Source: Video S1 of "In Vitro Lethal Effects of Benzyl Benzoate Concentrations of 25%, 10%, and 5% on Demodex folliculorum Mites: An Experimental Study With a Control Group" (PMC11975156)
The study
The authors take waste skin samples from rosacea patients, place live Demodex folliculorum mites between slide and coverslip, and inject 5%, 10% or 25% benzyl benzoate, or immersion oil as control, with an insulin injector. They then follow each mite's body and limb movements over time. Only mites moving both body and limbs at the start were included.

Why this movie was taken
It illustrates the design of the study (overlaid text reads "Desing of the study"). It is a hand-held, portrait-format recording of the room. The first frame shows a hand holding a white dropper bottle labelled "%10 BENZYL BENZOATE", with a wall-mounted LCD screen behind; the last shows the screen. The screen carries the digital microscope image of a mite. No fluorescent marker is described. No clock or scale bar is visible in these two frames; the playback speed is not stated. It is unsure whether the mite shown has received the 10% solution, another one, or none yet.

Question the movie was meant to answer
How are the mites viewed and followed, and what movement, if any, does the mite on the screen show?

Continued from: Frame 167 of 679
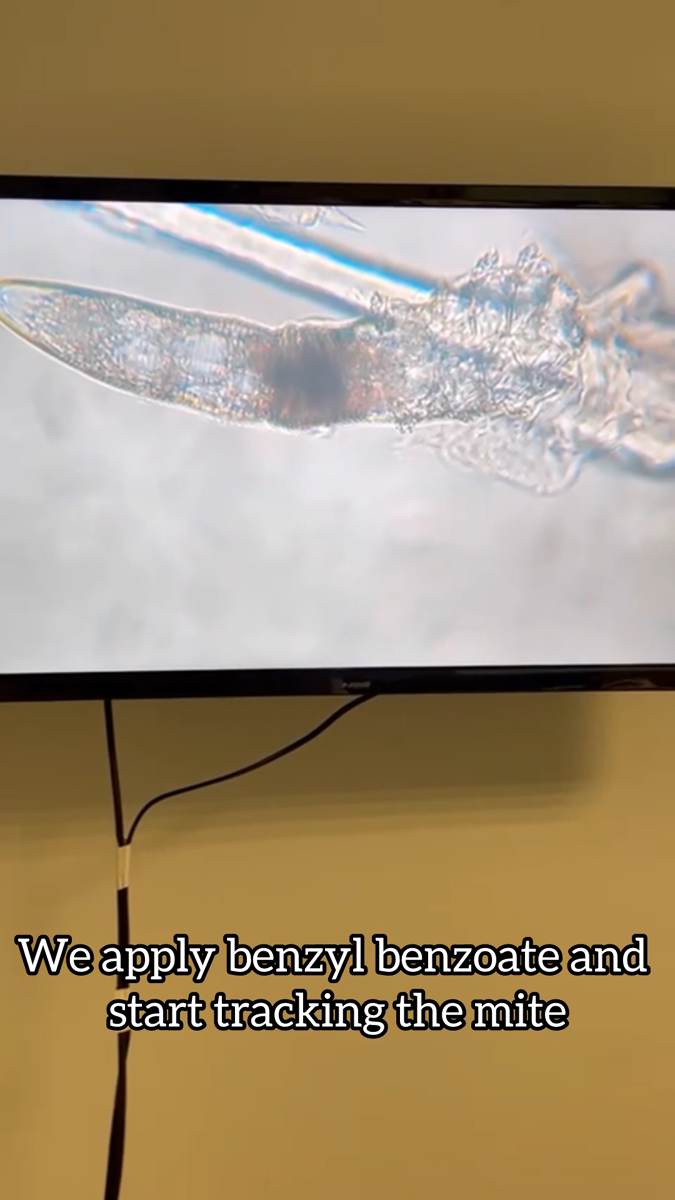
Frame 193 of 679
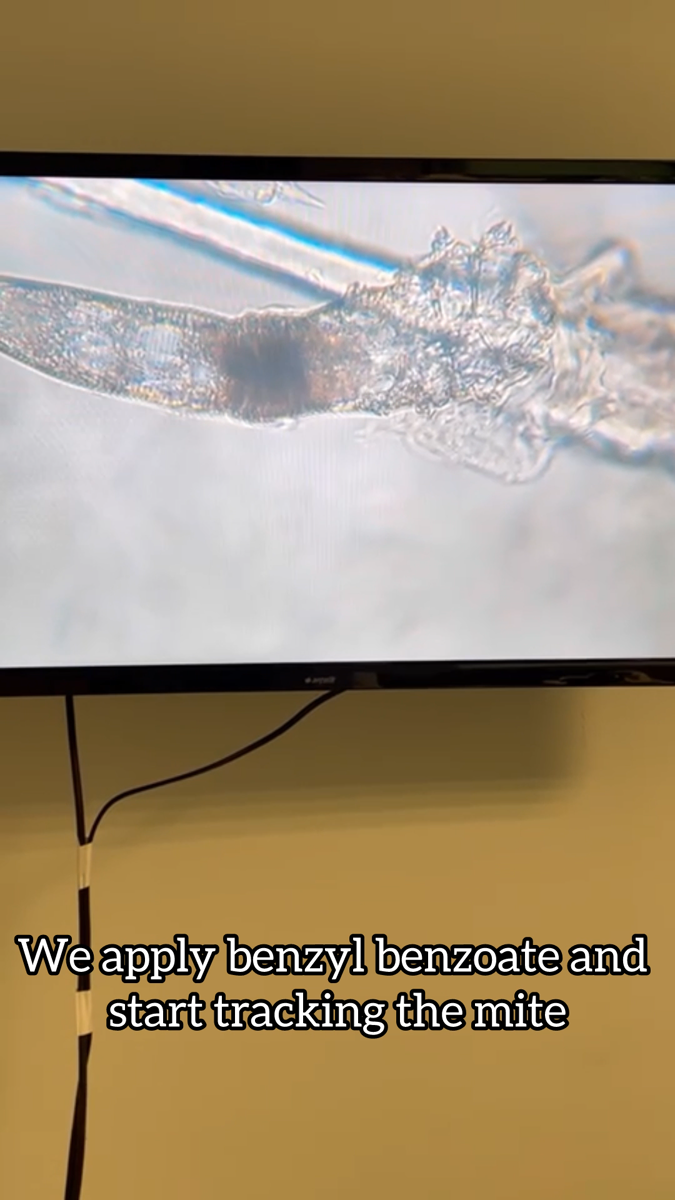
The mite makes its first return jerk. The tail creeps a little closer to the neighbouring shaft until about frame 177. Then within some six frames, around frame 181, the whole body behind the legs drops away by about two degrees and stays there. The dark mass drops too, and the movement fades out only within the leg-bearing podosoma. The opisthosoma therefore swings as one fairly stiff piece on the legs instead of unbending at the dark mass.

As the body drops, the hindmost leg on the shaft side, which had been lying over the shaft, folds in and disappears behind the body margin. The hindmost stub on the opposite margin also draws in. Letting go with these legs could release the bent body, with muscle relaxation and cuticle recoil doing the rest, but the order of cause cannot be proved here.

The shaft and a loose fragment across it keep their places, so neither camera movement nor strong flow explains the jerk, and a fresh injection probably did not happen. Body and legs both move, so the neuromuscular system works, whatever the dose.

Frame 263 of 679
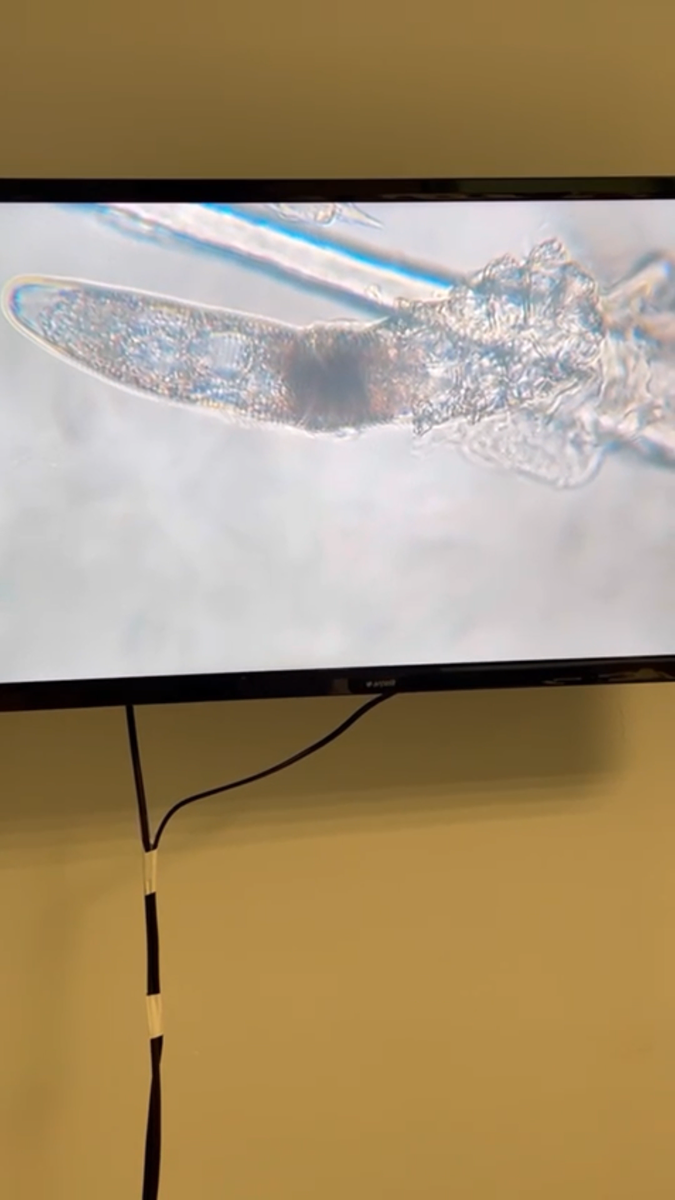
The mite slowly lifts its opisthosoma toward the shaft again while its legs step. After the drop the tail stays low until about frame 205, then climbs by about three degrees, evenly and without a jerk. The leg-bearing front hardly shifts, and the dark mass moves much less than the tail, so the bend forms near and behind the dark mass, probably by slow shortening of shaft-side muscles.

On the podosoma, the nearer of the two forward stubs folds down toward the body around the middle of the interval, while the more forward one stays raised. On the opposite margin, a stub just ahead of the dark mass extends and stays out. At the end the hindmost shaft-side leg starts to re-emerge. The shaft, its fragment and the skin flap beside the mite stay fixed and equally sharp, so these are separate leg strokes, and not focus or settling debris.

The tail tip is rounded and clear, with no bulge or break, so the cuticle probably still holds the internal fluid. The mite is active, and no benzyl benzoate effect can be read.

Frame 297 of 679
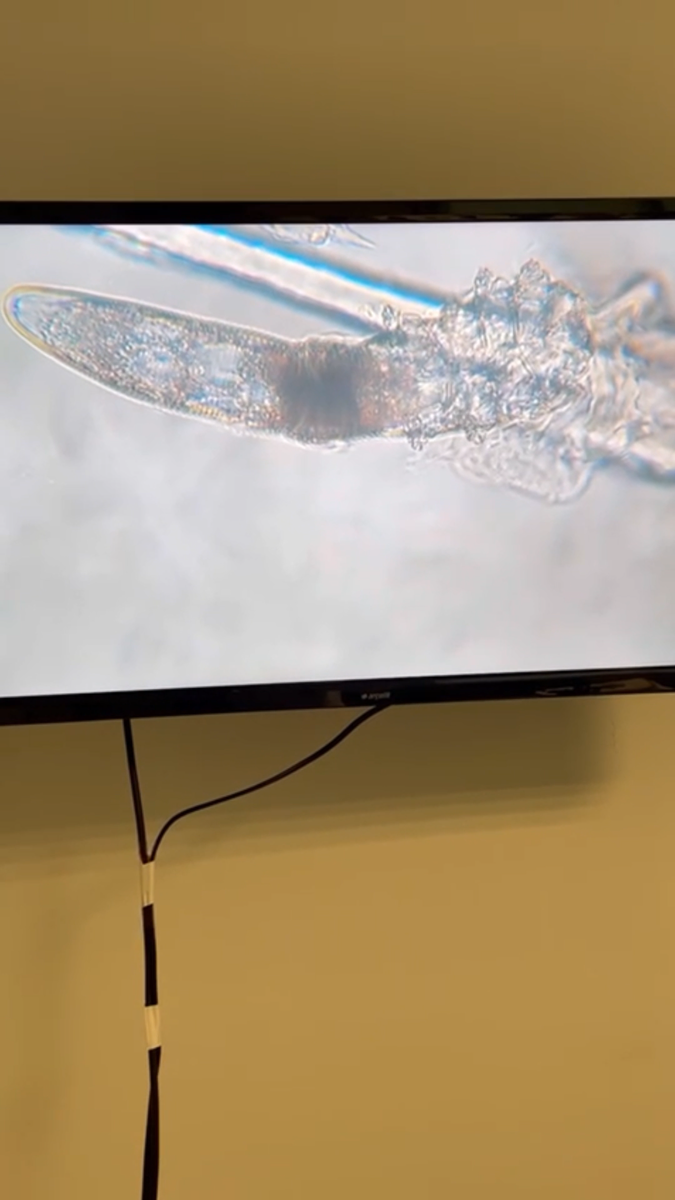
The mite is moving its legs while its opisthosoma rises slightly further. The hindmost leg, just ahead of the dark mass on the shaft side, emerges progressively in the first half of the interval, then stays out over the shaft. Further forward, one stub pushes outward while its neighbour draws back. The skin flap and shaft do not move, so these opposed shifts are separate limb strokes.

Stubs are also visible on the opposite margin. The lobed front is therefore the leg-bearing podosoma, perhaps with some skin material attached.

Leg muscles probably drive these short reaches, which in a follicle would grip the wall. At the same time the whole body behind the legs, dark mass included, tilts another two degrees or so toward the shaft, turning about the podosoma. Legs pushing on the shaft side and its surroundings could lever it, or body-wall muscles could pull it. The forward legs move in opposite directions, so a swinging body is not simply dragging them along. If benzyl benzoate is already present, nerves and muscles still work, but exposure and dose remain unconfirmed.

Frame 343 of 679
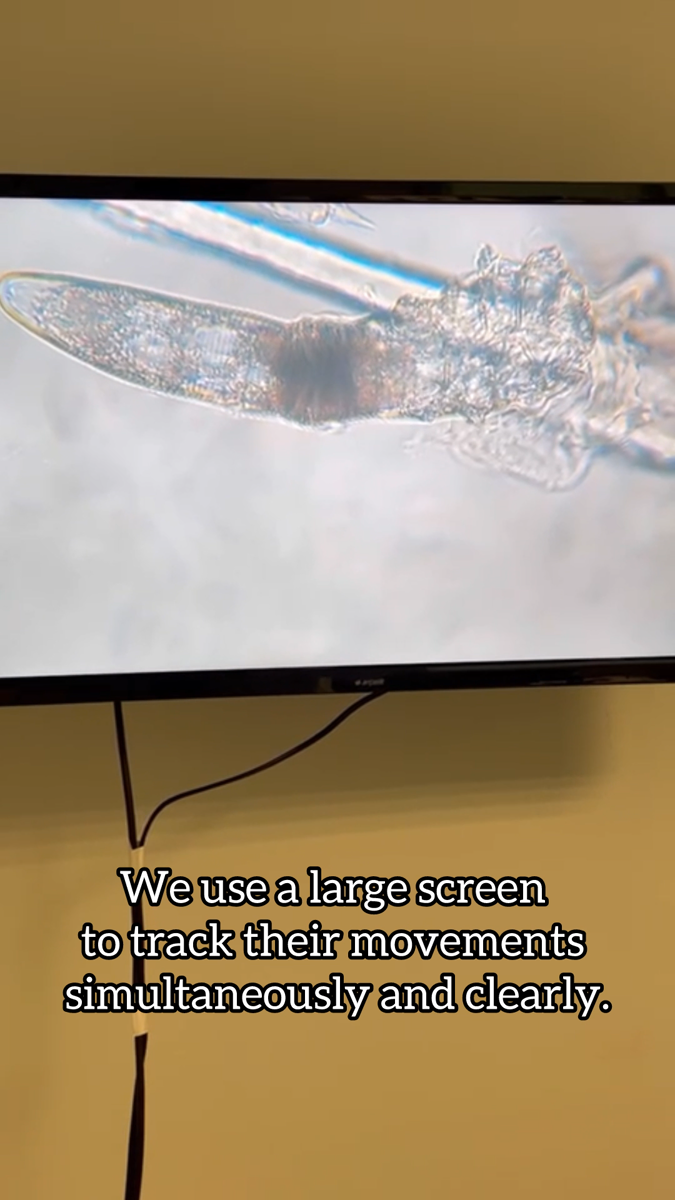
The mite works its legs again while its tail eases back slightly. Soon after frame 305 the tail drops by about one and a half degrees behind the dark mass, which hardly moves, and then holds. At the dark mass the shaft-facing margin rises into a rounded shoulder, with a sharper notch just behind it, and wavy creases cross the mass. Muscles around this region are probably pleating the ringed cuticle there, though a body roll could exaggerate it.

On the podosoma, the hindmost shaft-side leg slides back along the shaft edge and draws in from about frame 310, and the hindmost stub on the opposite margin is withdrawn too. Meanwhile the nearer forward stub stays out, and its neighbour reaches up and then starts to sink. Surrounding debris stays in place and sharp, so the legs are stepping separately.

The mite shows no loss of movement here, and its dose is still unknown.

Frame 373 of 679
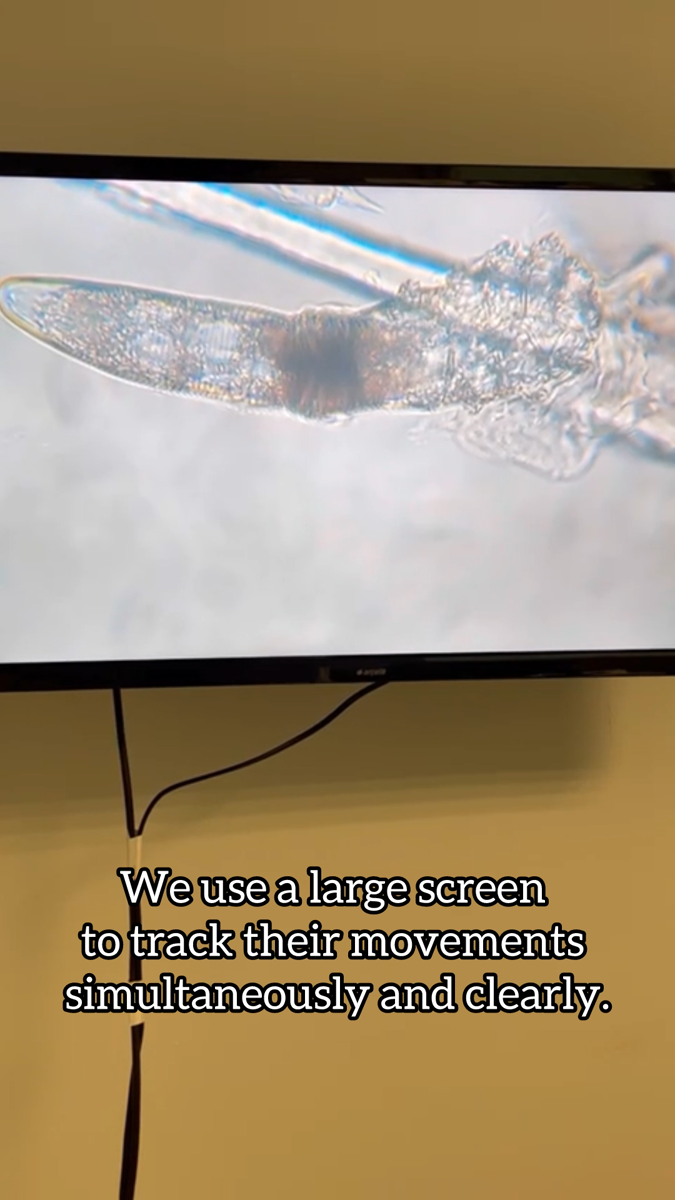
The mite swings its tail back in a quick jerk, the largest so far. At first the opisthosoma keeps its bend. Around frame 361, within about six frames, it drops away from the neighbouring shaft by some three and a half degrees, then stays there. The shaft stays in place, so camera movement does not explain the widening gap. The dark mass drops about half as far as the tail, and the shift fades to nothing only within the podosoma, so the whole opisthosoma turns stiffly about the leg-bearing region.

The hindmost shaft-side leg had already folded in before the jerk and begins to reach out again just after it. Release of its hold could let the bent body recoil, helped by muscle relaxation on the shaft side or shortening on the other. The tail stays about the same length, and the creased shoulder persists, so the bend at the dark mass is not unfolded.

After the jerk the nearer forward leg also draws in. A sudden reversal with stepping legs shows that the mite was not paralysed during its holds, but the dose remains unknown.

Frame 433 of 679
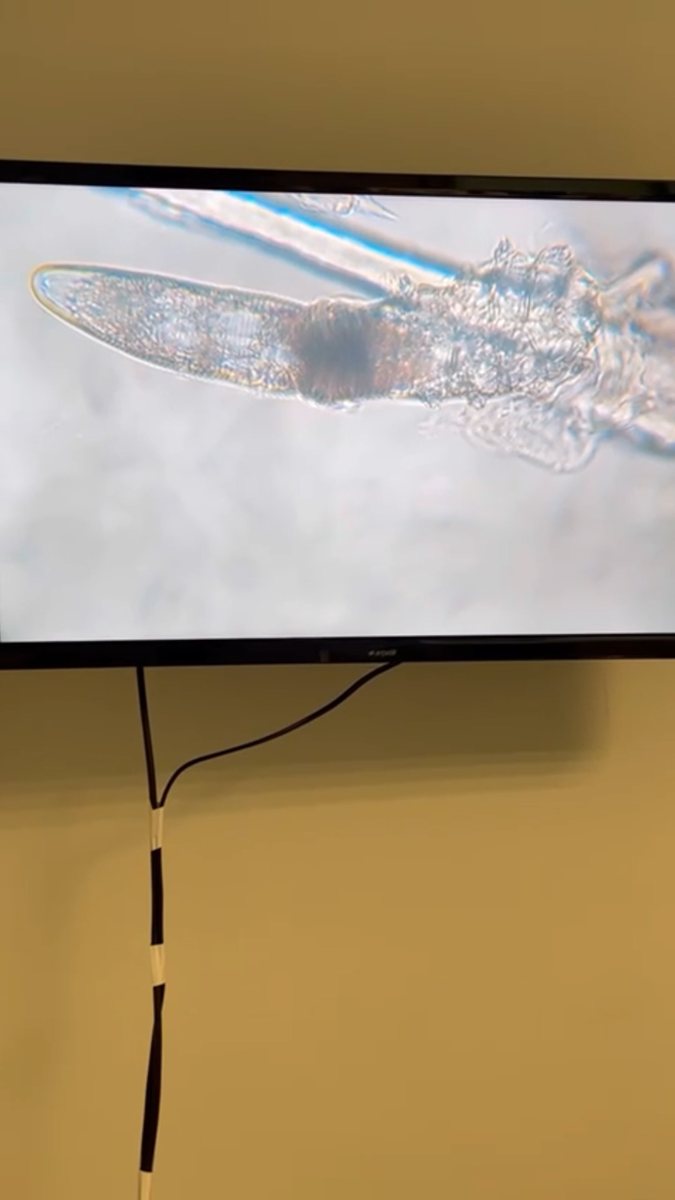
The mite slowly carries its body back toward the shaft while its legs keep stepping. The tail keeps nearly the same angle, but the whole opisthosoma, dark mass included, shifts toward the shaft by about an eighth of the body's width. The podosoma stays put, so the body is bending between the dark mass and the forward legs. Legs levering the trunk, or slow shortening of shaft-side muscles there, would explain it. The length from tail tip to dark mass is unchanged once the smaller view is allowed for, and the creased bulge remains.

On the podosoma, the hindmost shaft-side leg reaches out over the shaft early in the interval and stays there. The most forward stub rises to a peak about halfway and sinks again, while its neighbour stays folded and then rises late, so the two alternate. A stub on the opposite margin comes out and goes in again. The shaft and skin flap stay still and equally sharp.

Slow body lifts with alternating legs show a working neuromuscular system, but cannot reveal whether benzyl benzoate has reached it.

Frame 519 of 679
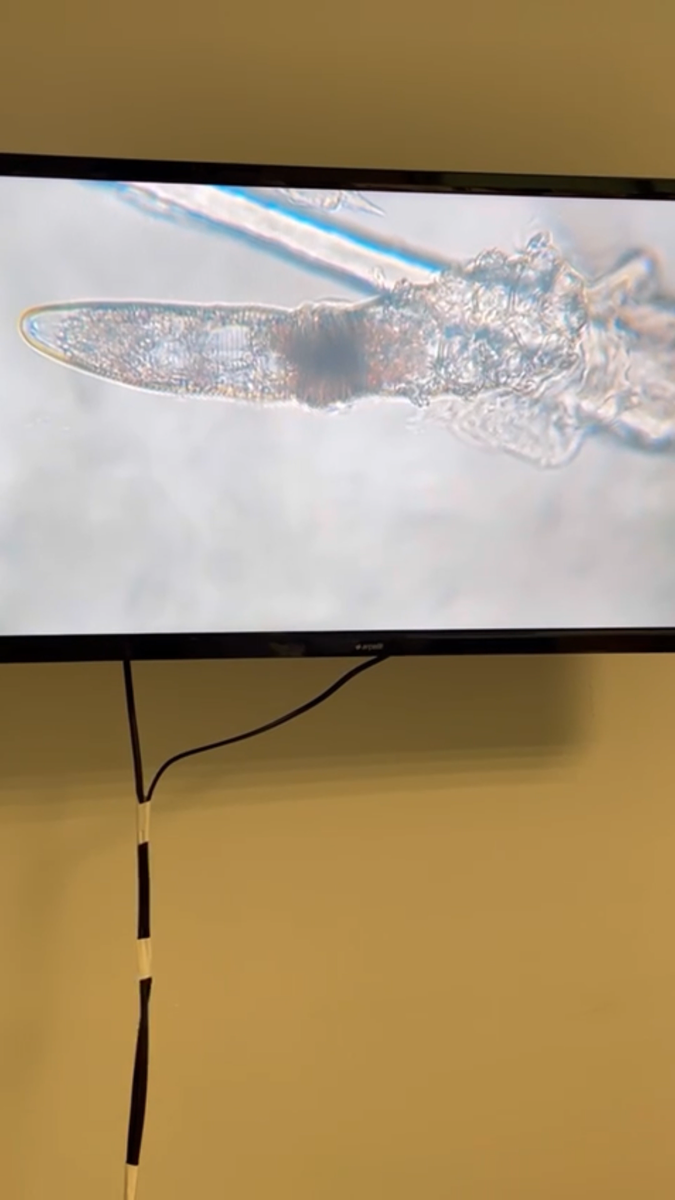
The mite makes a second, larger swing away from the neighbouring shaft, in two quick jerks. The tail sags by about a degree, then the body drops by about three degrees around frame 463 and by about three more around frame 487, with slower sinking between and after, roughly eight or nine degrees in all. The shaft keeps its angle, so this is not camera tilt. In each jerk the dark mass moves the same way by nearly half as much as the tail, and the shift fades out within the podosoma, which is the pivot.

The body is straightening: the opisthosoma now lies almost in line with the front. Recoil of a bent body, or shortening of muscles opposite the shaft, could drive it; the tail's length and taper barely change.

The hindmost shaft-side leg, which had lain over the shaft, draws in across the two jerks, as it did around the earlier drops, and its tip reappears only at the end. The nearer forward leg folds in while the most forward one reaches out. The nearby flap stays with the shaft, so these are separate strokes. Body and limb movement clearly persist, but with exposure unconfirmed this does not show resistance to benzyl benzoate.

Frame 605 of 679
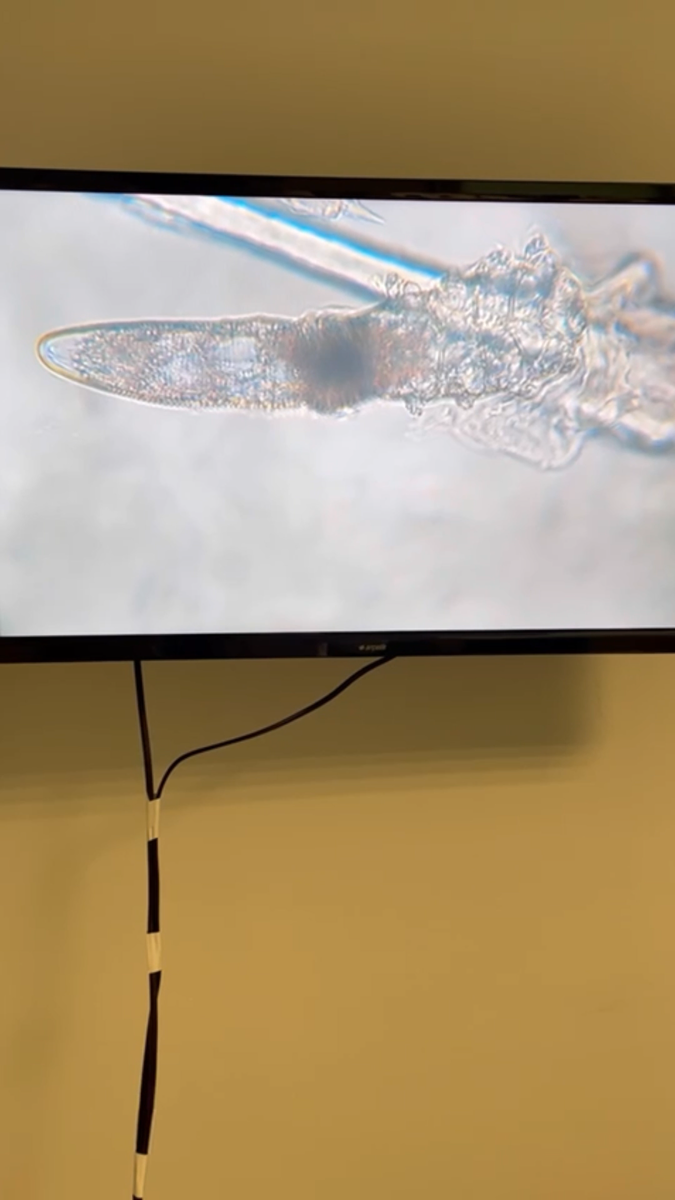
The mite sinks its tail a little further from the neighbouring shaft, this time slowly. The opisthosoma holds first, then from about frame 545 to 580 its tail sinks by about three degrees and holds again, while the shaft keeps its angle. The dark mass hardly moves sideways, so unlike the quick jerks this is a gradual unbending behind it, by opposing muscles or by relaxation and cuticle recoil. The distance from tail tip to dark mass also falls by about three per cent, so the ringed tail may telescope slightly or tip out of the plane.

On the podosoma, the nearer forward leg reaches up while its neighbour is folded, then the two swap. The hindmost shaft-side leg reaches out over the shaft from about frame 580 and stays there. The nearby flap stays in place and in focus, so the legs are stepping independently.

Body and limb movement therefore persist. The slower drop is not evidence of weakening: slow and quick movements have both occurred before, and the dose remains unconfirmed.

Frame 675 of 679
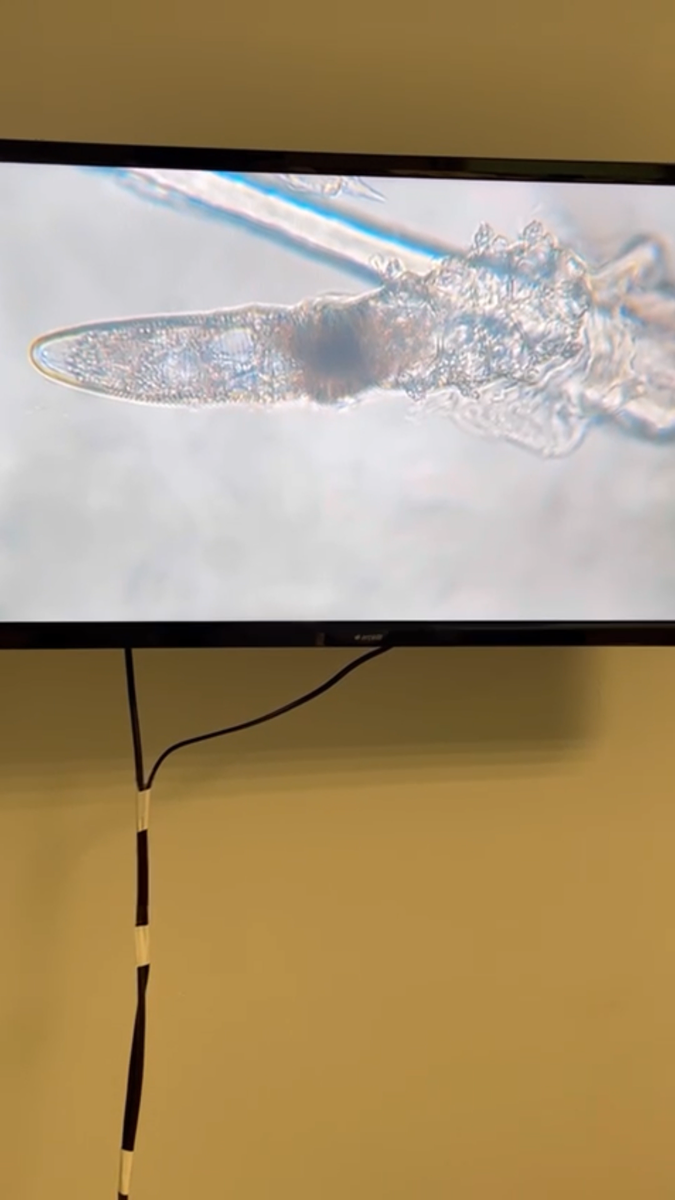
The mite makes one more drop in the same direction and then holds still. From about frame 637 to 665 the body behind the legs sinks by about three degrees away from the neighbouring shaft, more gradually than the earlier jerks, then settles. The shaft is the reference, so camera tilt does not explain it. The dark mass sinks about half as far as the tail, and the movement fades within the podosoma, so the opisthosoma again turns largely as one piece about the leg-bearing region. Tail length is little changed, and the outline remains smooth.

The hindmost shaft-side leg shifts its hold on the shaft as the drop begins but stays partly extended. The two forward legs, folded around mid-interval, rise and separate late, while a stub on the opposite margin, just ahead of the dark mass, becomes less distinct. The skin flap and shaft do not change, so these are leg strokes.

Overall, the mite shows repeated body strokes with stepping legs. Its neuromuscular system still works, but with exposure time and dose unseen, no benzyl benzoate effect can be judged.

